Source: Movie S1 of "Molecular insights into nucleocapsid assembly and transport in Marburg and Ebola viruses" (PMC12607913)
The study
The authors use live-cell fluorescence imaging of cultured human liver-derived Huh-7 cells to study how the nucleocapsids (protein-coated genomes) of Marburg virus (MARV) and Ebola virus assemble and move, and which viral proteins are involved.

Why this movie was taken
It belongs to the first experiments, on virus-infected cells. According to the methods, Huh-7 cells are infected with MARV (multiplicity of infection 1) and then transfected with a plasmid for a green fluorescent fusion protein, here MARV VP30-GFP. VP30 is a viral transcription factor that associates with nucleocapsids; the GFP is the only marker, shown in grey. The cells are treated with nocodazole, a microtubule-disrupting drug (15 µM, added 3 h before imaging in the methods). Single panel, widefield fluorescence. The printed clock (h:min:s) runs from 0 to 6 min 43 s, about 1 s per frame. A scale bar is at lower left; its length is not given.

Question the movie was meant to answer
How do the VP30-GFP signals in infected cells behave over time under nocodazole?

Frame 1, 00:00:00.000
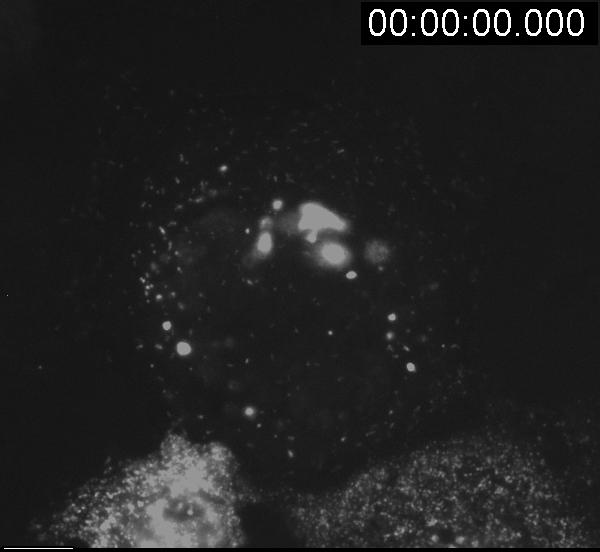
Marburg virus builds its nucleocapsids inside the host cytoplasm, in inclusion bodies where NP wraps the RNA genome and VP35, VP24, VP30 and the polymerase L gather. In other work, finished nucleocapsids leave these bodies as rods just under a micrometre long and ride on actin polymerisation, largely Arp2/3-dependent, toward the plasma membrane, where VP40 and GP support budding. VP30-GFP binds NP, so it marks both the inclusions and the released particles, though a spot alone does not prove a complete nucleocapsid. Nocodazole tests whether movement needs microtubules: if actin drives it, particles should keep travelling in the drug.

The central Huh-7 cell appears well into assembly. VP30 is concentrated in a few large, irregular inclusions, probably beside the nucleus, and in smaller rounded bodies scattered outward, while many faint dots and short rods, the likely nucleocapsids, populate the surrounding cytoplasm, densest along one flank. The little diffuse signal between them suggests that most VP30-GFP is bound in viral structures. The two neighbouring cells are instead crowded with puncta, perhaps reflecting a later infection stage or higher VP30-GFP expression. A single frame cannot show which particles are moving, and microtubules are unlabelled, so their loss is inferred from the treatment.

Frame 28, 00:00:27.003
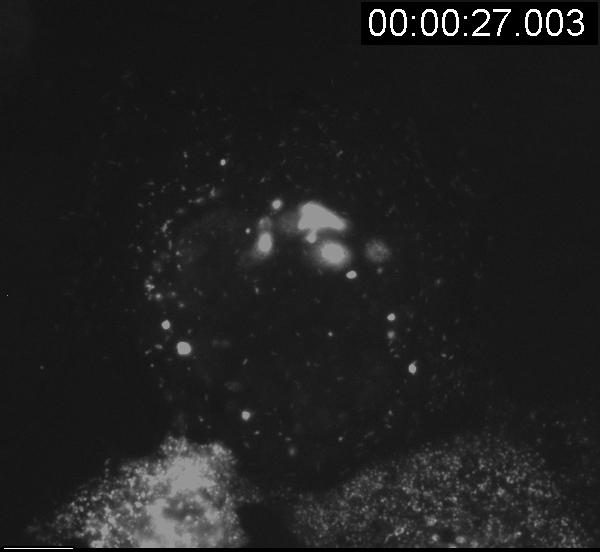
Assembly sites and released particles differ sharply in mobility, and a few small particles already travel. The large inclusions beside the presumed nucleus and the biggest rounded body on the flank hold position and outline, as expected of bulky condensates that are too large to diffuse far. Some smaller bodies do move: one between the large inclusions and the neighbouring cells creeps toward the cell edge, and one on the upper flank stays nearly still at first, then shifts outward in the last several seconds.

Most small VP30-positive particles jiggle in place, but not all. On the flank opposite the crowded one, a dim rod glides along the cell margin for about six of its own lengths between 2 and 27 s, on an almost straight path with its long axis along its heading. Such a straight, end-on path is hard to get by diffusion and fits actin pushing from one end, without a need for intact microtubules. The elongated particle near the lower edge behaves differently: it swings its axis and wanders back and forth with little net progress, then dims, probably by tilting or leaving focus. Directed and wandering particles therefore coexist in the same cytoplasm.

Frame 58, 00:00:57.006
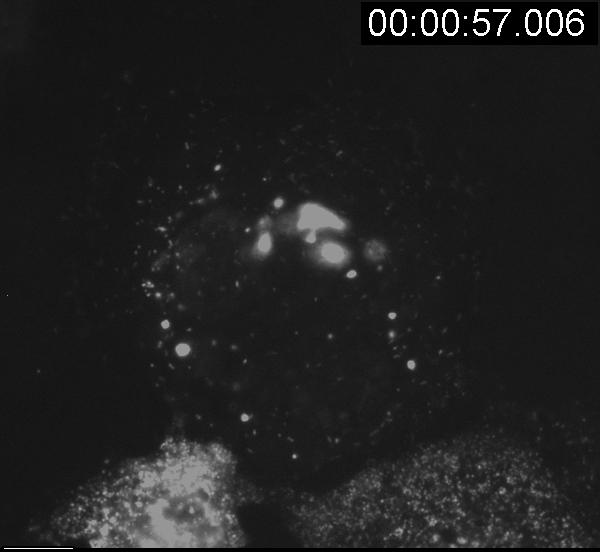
Long-range transport is under way in nocodazole, alongside particles that only wander. A dim VP30-positive rod passes below the biggest flank body and heads toward the cell edge, covering about seven of its own lengths in 11 s (36–47 s). A second particle, which had been looping near the brighter neighbouring cell, turns and runs past the same body over about 15 s. A third approaches one of the large inclusions, travelling about six lengths by 49 s. All three lie along their paths as they move, the pattern expected of nucleocapsids pushed from one end by actin, and their different headings exclude cytoplasmic flow as a common cause.

The elongated particle near the lower edge shows the other behaviour. It brightens again by 32 s, which supports tilting or defocus rather than loss of VP30, then swings through several orientations and finally looks nearly round, close to where it began.

The body I described as creeping toward the cell edge shifts sideways and largely returns, and the upper-flank body also wanders. Large inclusions keep their outlines without visible fusion or budding.

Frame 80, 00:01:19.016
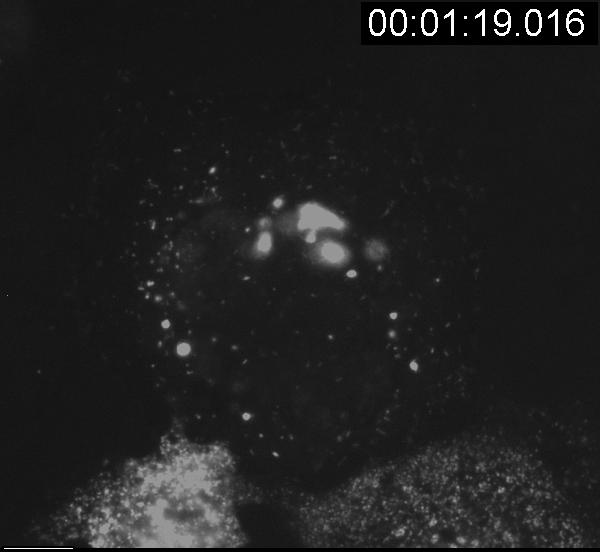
One of the brighter VP30-positive particles now joins the travellers, so wandering and directed movement can be phases of the same particle. The elongated particle near the lower edge, probably a nucleocapsid, lingers until about 64 s, then travels several of its own lengths toward the neighbouring cell by 79 s, fastest around 68–75 s. It first turns broadside and then slants, and its last steps lie roughly along its long axis. That fits a rod pushed from one end by actin, reported for filovirus nucleocapsids in other work, and would not need microtubules. Over the same seconds a dim particle beside a rounded body on the opposite flank moves about four lengths inward along the cell margin, so the behaviour is not local to one spot. With actin unlabelled, the motor is inferred.

Below the large inclusions, another rod swings from upright to nearly level but shifts only modestly, so turning and travel are not tightly coupled. A lobe beside the lower rounded body becomes less distinct, but release cannot be told from a passing particle. The large inclusions remain anchored and unchanged.

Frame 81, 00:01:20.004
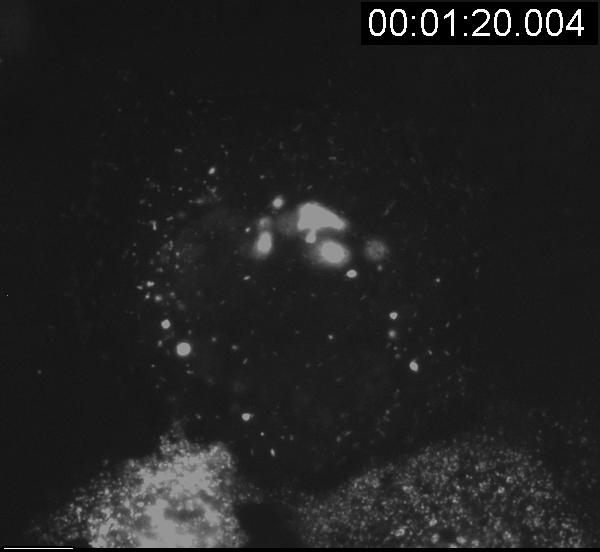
The elongated VP30-positive particle pauses its run toward the neighbouring cell and reorients. Within this single second it swings from a slant to nearly upright while its centre shifts by less than its own length, slightly back toward the cell interior. A nucleocapsid pushed by an actin tail could turn like this if the tail stalled or detached, but thermal rotation of a free rod looks the same, and one second is too short to tell whether the run has ended. The step neither strengthens nor rules out actin-driven transport.

The lobe beside the lower rounded body is distinct again, which weakens the idea that something was released when it became less clear; a small particle tethered to or jostling beside the body, or a change in focus, is more likely. The other assembly sites hold their positions, and the flank puncta largely keep their arrangement, so there was no cell-wide drift that would explain the rod's turn.

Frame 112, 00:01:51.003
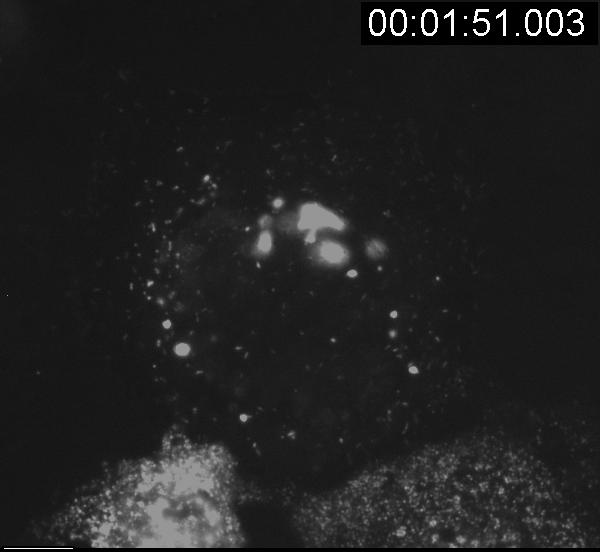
A VP30-positive rod now makes the longest run so far: between 80 and 98 s it travels about eleven of its own lengths from the lower edge along the cell margin to the far flank, almost straight and with its long axis along its path. If such rods are about 0.9 µm long, as Marburg nucleocapsids are in other work (PMC6923871), it moves at roughly 0.5 µm per second, close to speeds reported in infected cells. Nothing near it is carried along, so propulsion, probably by actin, is far more likely than flow or diffusion.

Headings do not all point outward. The elongated particle that had run toward the neighbouring cell turns back: it jitters until about 90 s, then swings level and shifts sideways and inward by several of its lengths, ending among other dim particles where its identity is less certain. A second rod slants and moves toward the lower end of a large inclusion, travelling roughly along its axis until about 90 s, then stands upright and nearly stops for 15 s. Nothing shows it entering the inclusion.

The large inclusions stay anchored, and most smaller bodies shift only slightly, apart from a modest move by the upper-flank body.

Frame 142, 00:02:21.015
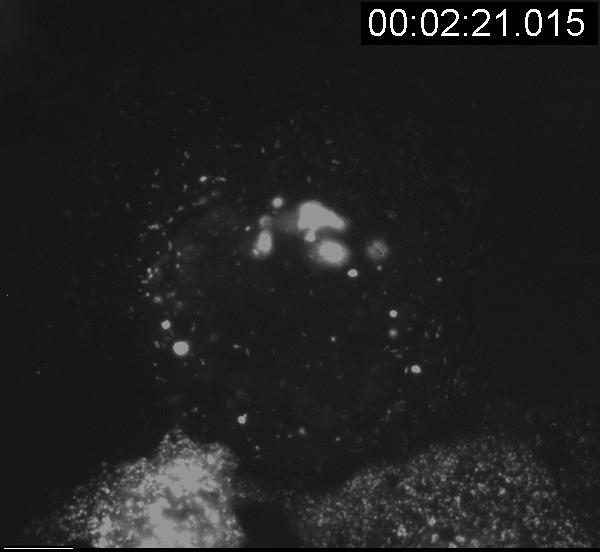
Directed runs continue on the far flank while other VP30-positive particles stay beside assembly sites for tens of seconds. Between 129 and 141 s a rod travels about six lengths away from the rounded body on that flank, heading toward the perinuclear side, and another moves a similar distance the opposite way at 131–141 s. Two nearby particles passing in opposite directions cannot be carried by one stream, so each is probably pushed by its own actin.

Attachment or local trapping is seen elsewhere. The lobe on the lower rounded body swings from its side to its top by about 121 s and then stays in contact, turning only slightly, which favours a tethered particle, possibly a nucleocapsid bound through NP or still incompletely released. The rod below the large inclusion remains nearly stationary, edges upward and is no longer separate at 141 s, when a bright spot lies on the inclusion's lower margin. It may have docked there, but widefield overlap could look the same.

Near the lower edge, the brightest small particle hardly moves until about 122 s, blurs, then reappears elongated and shifts modestly sideways. The large inclusions remain anchored.

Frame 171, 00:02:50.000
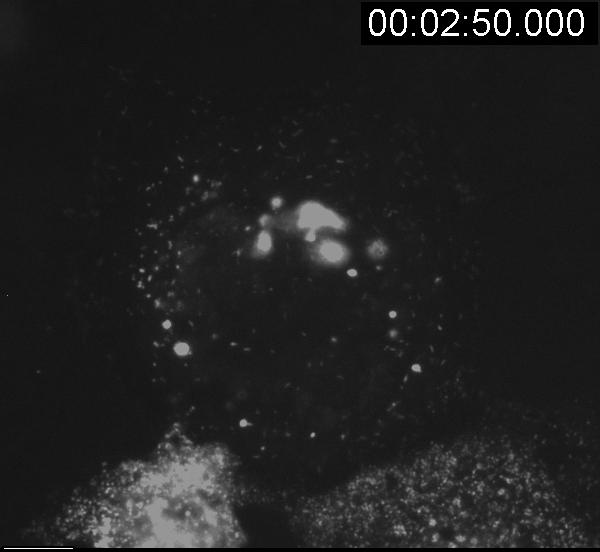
The rod that had merged with the large inclusion's lower margin did not stay docked. Its bright spot slides around to the inclusion's outer side, separates by about 148 s, then moves off by one to two of its own lengths before slowing near 160 s. It therefore seems to have skirted the inclusion, passing over, under or along it, rather than fusing with it.

On the far flank, the rod already running toward the perinuclear side keeps going until about 165 s, about fifteen lengths in all since 129 s, while a second particle curves past two rounded bodies there at 141–169 s, covering about eight lengths the other way. Both keep their long axes near their headings, as actin-pushed nucleocapsids would.

On the crowded flank, the upper-flank body shifts about two of its own diameters over ten seconds from 160 s, and two puncta farther down move outward about one rod length. Puncta between and beside them hardly move, so this is not a shift of the whole cortex.

The small particle near the lower edge pivots, then moves one or two lengths toward the cell edge at 160–166 s. The lobe swings from the top of the lower rounded body to its side without separating, which favours a flexible tether.

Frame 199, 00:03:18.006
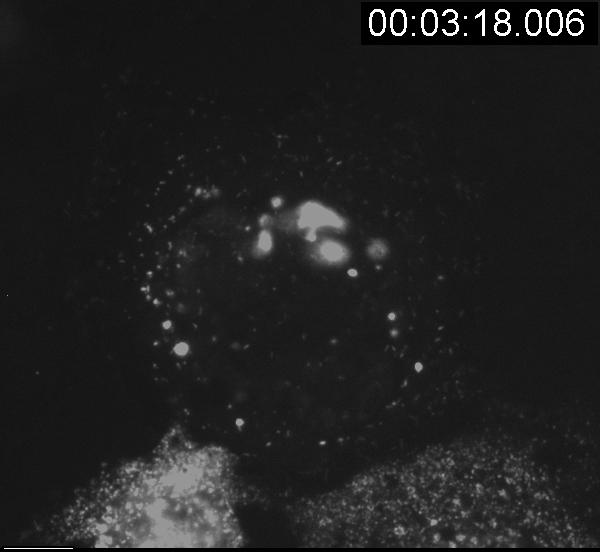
A VP30-positive rod near the lower edge makes another short run, again after a reversal. It drifts a little over one length inward until about 179 s, then turns back and travels three to four lengths toward the cell edge by 198 s, fastest in the first five seconds and slanted along its path for much of the way. On the inner side of the crowded flank, another bright rod runs more steadily, about five lengths toward the upper flank between 171 and 197 s, lying along its heading and threading between puncta that stay still. Both fit nucleocapsids pushed end-on by actin without intact microtubules.

The lower rounded body shifts toward the neighbouring cell until about 180 s and then partly returns. Its lobe stays in contact, swinging from the side to below, so they probably remain tethered.

The upper-flank body does not settle back. It continues down the flank and by 198 s lies against a cluster of dimmer particles, several of its own diameters from where it began the movie. The assembly bodies therefore differ in mobility: this small one migrates, whether pushed by actin or carried by local cytoplasm, while the large inclusions remain anchored.

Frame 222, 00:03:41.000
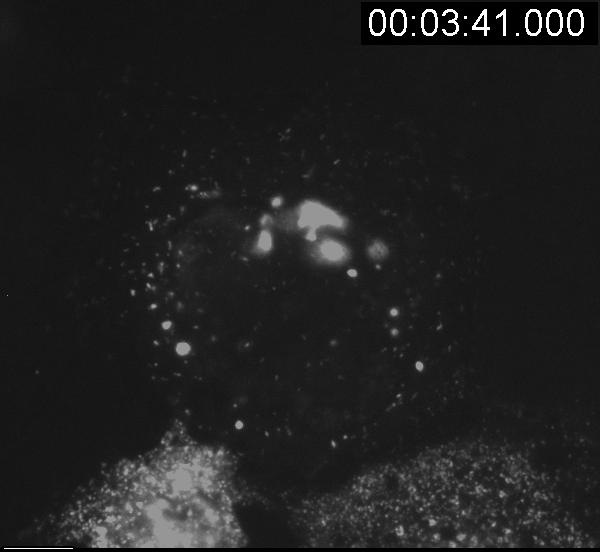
The probable nucleocapsid near the lower edge ends its run and mostly pivots. The rod swings from a shallow slant through level to a steep slant in the opposite direction, while creeping only one to two of its own lengths, with the largest step, roughly along its axis, at about 206–210 s. Propulsion that pauses as an actin tail stalls or detaches would fit, but so would free rotational diffusion.

Other VP30-positive particles keep running. On the inner side of the crowded flank, a rod travels nearly straight for about four lengths between 203 and 214 s with its long axis on its path, while bright puncta beside it stay put. Farther out, another particle moves outward on its own until about 206 s, pauses, then moves on along a different heading, with its inner neighbour and both rounded bodies nearly still. Neither can be explained by moving cortex.

The lower rounded body moves about one diameter sideways until 206 s, its lobe on the trailing side, then returns by 210 s. That recoil suggests an elastic tether or cytoplasmic confinement. The lobe then becomes indistinct, but no departing particle is seen. The large inclusions remain anchored.

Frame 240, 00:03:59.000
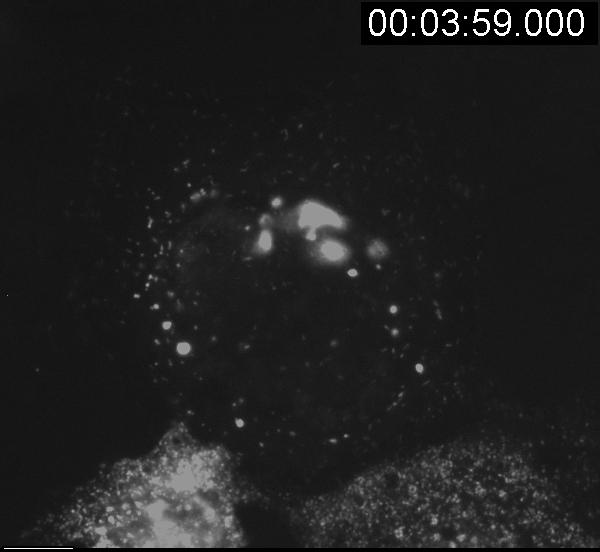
Short outward moves continue near the lower edge. A second small VP30-positive particle there stays put until about 227 s, then travels two to three of its own lengths toward the cell edge by 239 s in consistent steps, while nearby dots barely move. On the far flank a dim particle starts outward at about the same time and covers some three lengths, and one among the crowded flank's puncta also moves about three lengths by 236 s. Independent movement in three places favours local propulsion, probably by actin, over bulk flow, although diffusion over such distances cannot be excluded. No run in these seconds matches the longest earlier ones.

The original rod mostly pivots, from a steep slant to nearly level, with little travel. The flank particle that had moved outward alone wanders and ends slightly inward, so that move was not sustained export.

The upper-flank body shifts inward after about 227 s and gives way to a dimmer, elongated group; it may be several clustered particles separating, or one body leaving focus. The lower rounded body only jitters, with no release visible. The large inclusions remain anchored.

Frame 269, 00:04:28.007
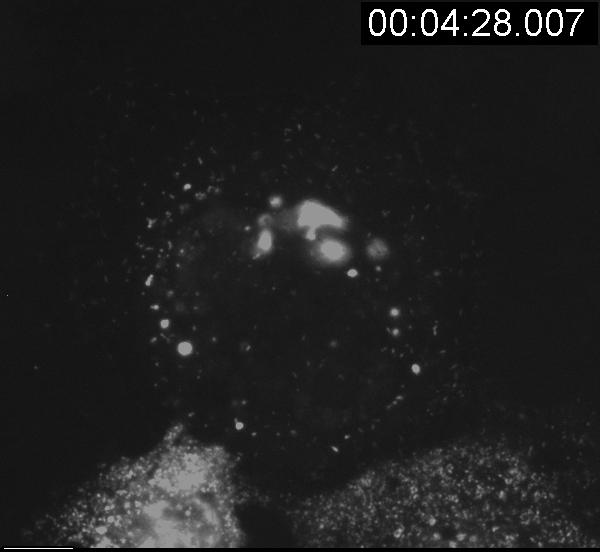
Directed runs resume inside the crowded flank. A VP30-positive rod leaves the region between the upper-flank group and the large inclusions and travels about seven lengths down the flank at 239–260 s, long axis along its path, while on the far flank another particle continues outward by about five lengths. Below the large inclusion, a rod edges up to the inclusion's lower tip by about 250 s and overlaps it by 264 s, another close approach to an assembly site, though widefield overlap does not prove contact.

Other particles gather. The outermost of a flank trio turns back inward and by 268 s lies against the other two in a short chain, from binding or from crowding in the same pocket.

The upper-flank body becomes compact again by about 248 s at its earlier brightness, which favours one body that had left focus over a cluster that split. It then moves outward a few widths until about 263 s while dimmer dots stay behind.

The probable nucleocapsid near the lower edge waits about 25 s, then steps roughly one length outward after 263 s, along its slanted axis. The lower rounded body jitters and again shows a lobe, now toward the cell interior. The large inclusions remain anchored.

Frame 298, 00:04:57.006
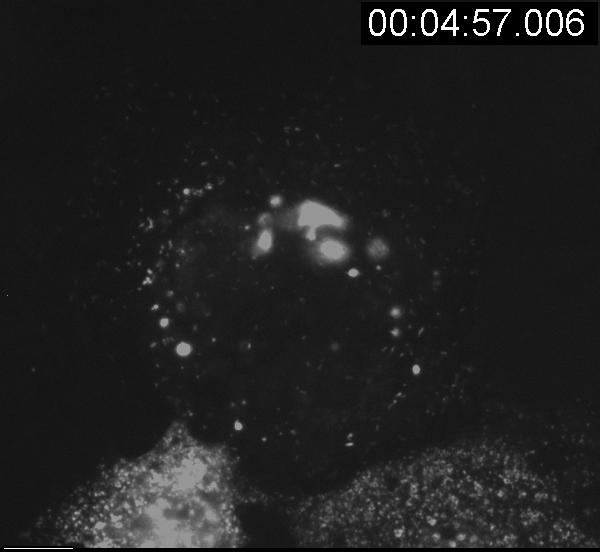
Close contact with another particle now appears to hold the probable nucleocapsid near the lower edge. The rod leaves its outward position and moves about two lengths sideways and slightly inward within five seconds, to lie beside a smaller VP30-positive dot. It remains there until 297 s, pivoting toward level while the pair stays within about one rod length. Capture by a shared tether or actin-rich pocket would fit, but side-by-side overlap does not prove binding. The rod's starting slant lay across this path, so the step is poor evidence for end-on actin pushing and suits diffusion or being carried by moving cytoplasm.

Elsewhere transport continues. A faint particle beyond the large inclusions travels more than seven lengths inward in 14 s from about 270 s, and a brighter one on the outer part of the crowded flank moves four to five lengths by 282 s.

The flank chain loosens and regroups without dispersing, favouring local confinement over stable fusion. The upper-flank body settles slightly inward. A small dot beside the lower rounded body steps a few of its own widths, mainly after 282 s, while that body jitters with its lobe still attached on the cell-interior side. The large inclusions remain anchored.

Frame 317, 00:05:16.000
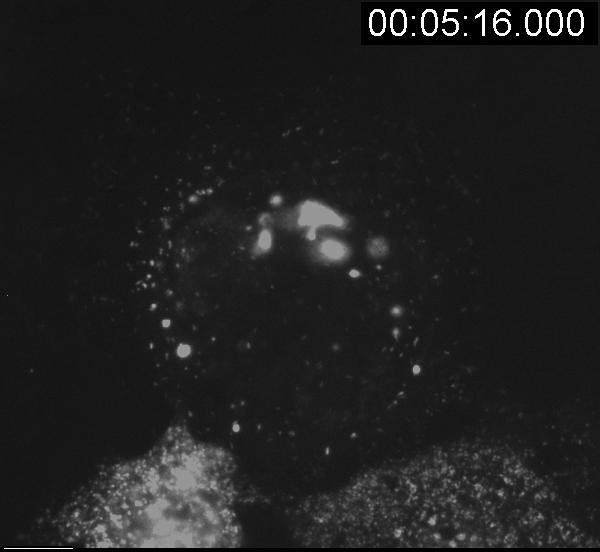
A VP30-positive rod appears to leave the edge of a large inclusion. A bright spot bulges from the inclusion's outer side from about 304 s, becomes a separate level rod by 310 s and moves outward about two of its own lengths by 316 s. This is the closest the movie has come to showing release, but a rod had earlier overlapped this inclusion and reappeared at its side, and another merged with its lower tip at about 264 s, so a particle passing over or along the inclusion explains it equally well.

The probable nucleocapsid near the lower edge breaks away from its neighbour, so any capture was transient and their closeness may have been chance. The rod pivots beside the smaller dot, swings through a steep slant, then travels about three lengths along the cell margin and slightly outward, its largest step, at about 306–310 s, roughly along its slant. That fits renewed actin pushing. The dot shifts only slightly the other way, against shared flow.

The flank chain opens into separate dots, mostly after 310 s, supporting a loose association. The bright upper-flank spot drifts gradually inward and dims slightly. The large inclusions remain anchored, and the lower rounded body jitters with its lobe attached.

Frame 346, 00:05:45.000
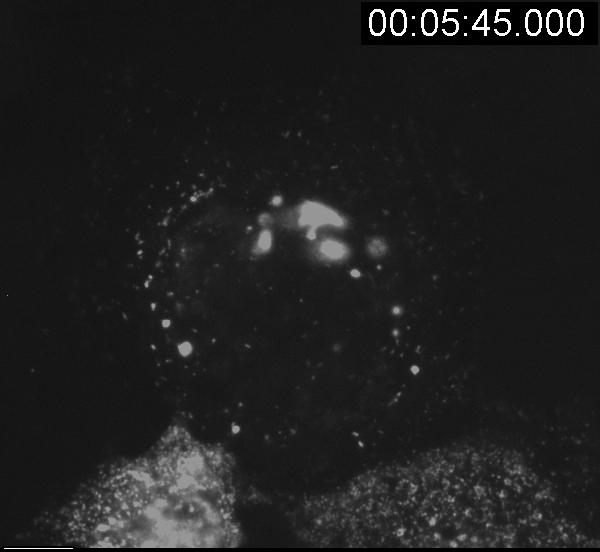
The rod that separated from the large inclusion keeps travelling. It moves outward across the cytoplasm for several more of its own lengths by 345 s, turning at about 330 s and keeping its long axis near its heading, while dim particles around it stay in place. Whether it was released from the inclusion or only passed along it, it is transported away without intact microtubules, most simply by actin pushing. On the outer part of the crowded flank a second rod begins a similar run, about four lengths at 330–343 s.

The probable nucleocapsid near the lower edge retraces its last excursion, returning about four lengths along the cell margin to lie beside the smaller dot it had left. It mostly turns in place until about 327 s, shifts modestly while lying level until 335 s, then makes its largest step after 340 s. It is steeply slanted before and after that step, partly across the path, so end-on pushing explains the slow middle phase better than the fast finish. The second meeting makes a shared pocket or loose tether more plausible, though back-and-forth diffusion could also reunite them.

On the flank, two puncta settle into a close pair by about 335 s. The lower rounded body jitters, its lobe visible again from about 333 s. The large inclusions remain anchored.

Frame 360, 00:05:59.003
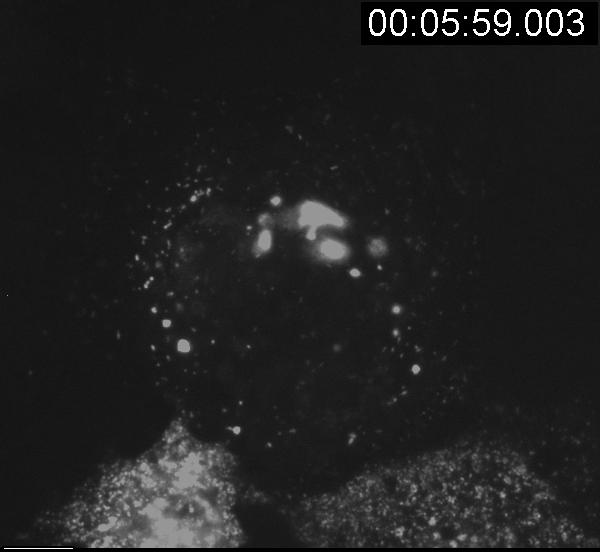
Two directed VP30-positive rods continue outward together with the local interactions. The one that left the large inclusion's edge moves about four more lengths by 359 s, about ten in a straight line since 309 s, and the outer-flank rod advances about three along the cell margin. Sustained travel for 30–50 s with the long axis on the path is well beyond confined wandering and fits actin transport of nucleocapsids.

The probable nucleocapsid near the lower edge draws closer to the smaller dot, mainly after 350 s. By 357 s they are barely separable, then turn and shift a little sideways together by 359 s. This joint movement strengthens the case for a loose tether or shared actin-rich pocket, although overlap does not prove binding.

The lobe of the lower rounded body swings to face the adjacent neighbouring cell by about 350 s and stays there, which favours persistent attachment, although capture of another particle is possible. A small particle nearby steps outward by roughly its own length around 350–352 s, then slows.

The biggest rounded body on the flank shifts slightly from about 357 s, so its confinement has some give. The flank pair loosens, while the large inclusions remain anchored.

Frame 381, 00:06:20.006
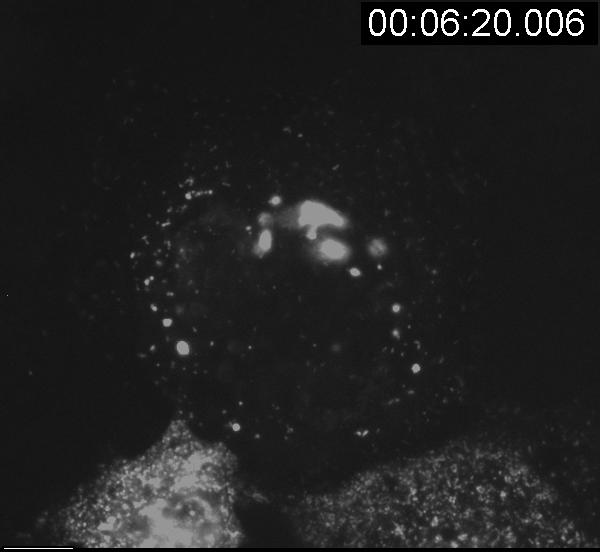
The probable nucleocapsid and its companion dot near the lower edge travel together, the best support yet for a loose link or a shared actin-rich pocket. The pair shifts about one rod length along the cell margin and slightly inward, mostly between 362 and 370 s, while swinging from steep to level. By 380 s it opens into a V of two separable particles that still nearly touch, which argues against fusion.

The outer-flank rod keeps running along the edge of the crowded flank, about five lengths further by 378 s and roughly eleven in a straight line since 330 s, lying along its curved path. A nucleocapsid sliding along the cell periphery in nocodazole fits actin transport, though no budding is seen.

The bright upper-flank spot moves slightly outward, and by about 370 s several VP30-positive particles trail inward from it in a nearly straight row. They may lie along an actin bundle, though chance alignment is possible. The biggest flank body becomes more oval, so it either turns or deforms. The lower body's lobe swings to the interior side at about 366–369 s and back toward the neighbouring cell by 372 s without separating, which supports attachment. The large inclusions remain anchored.

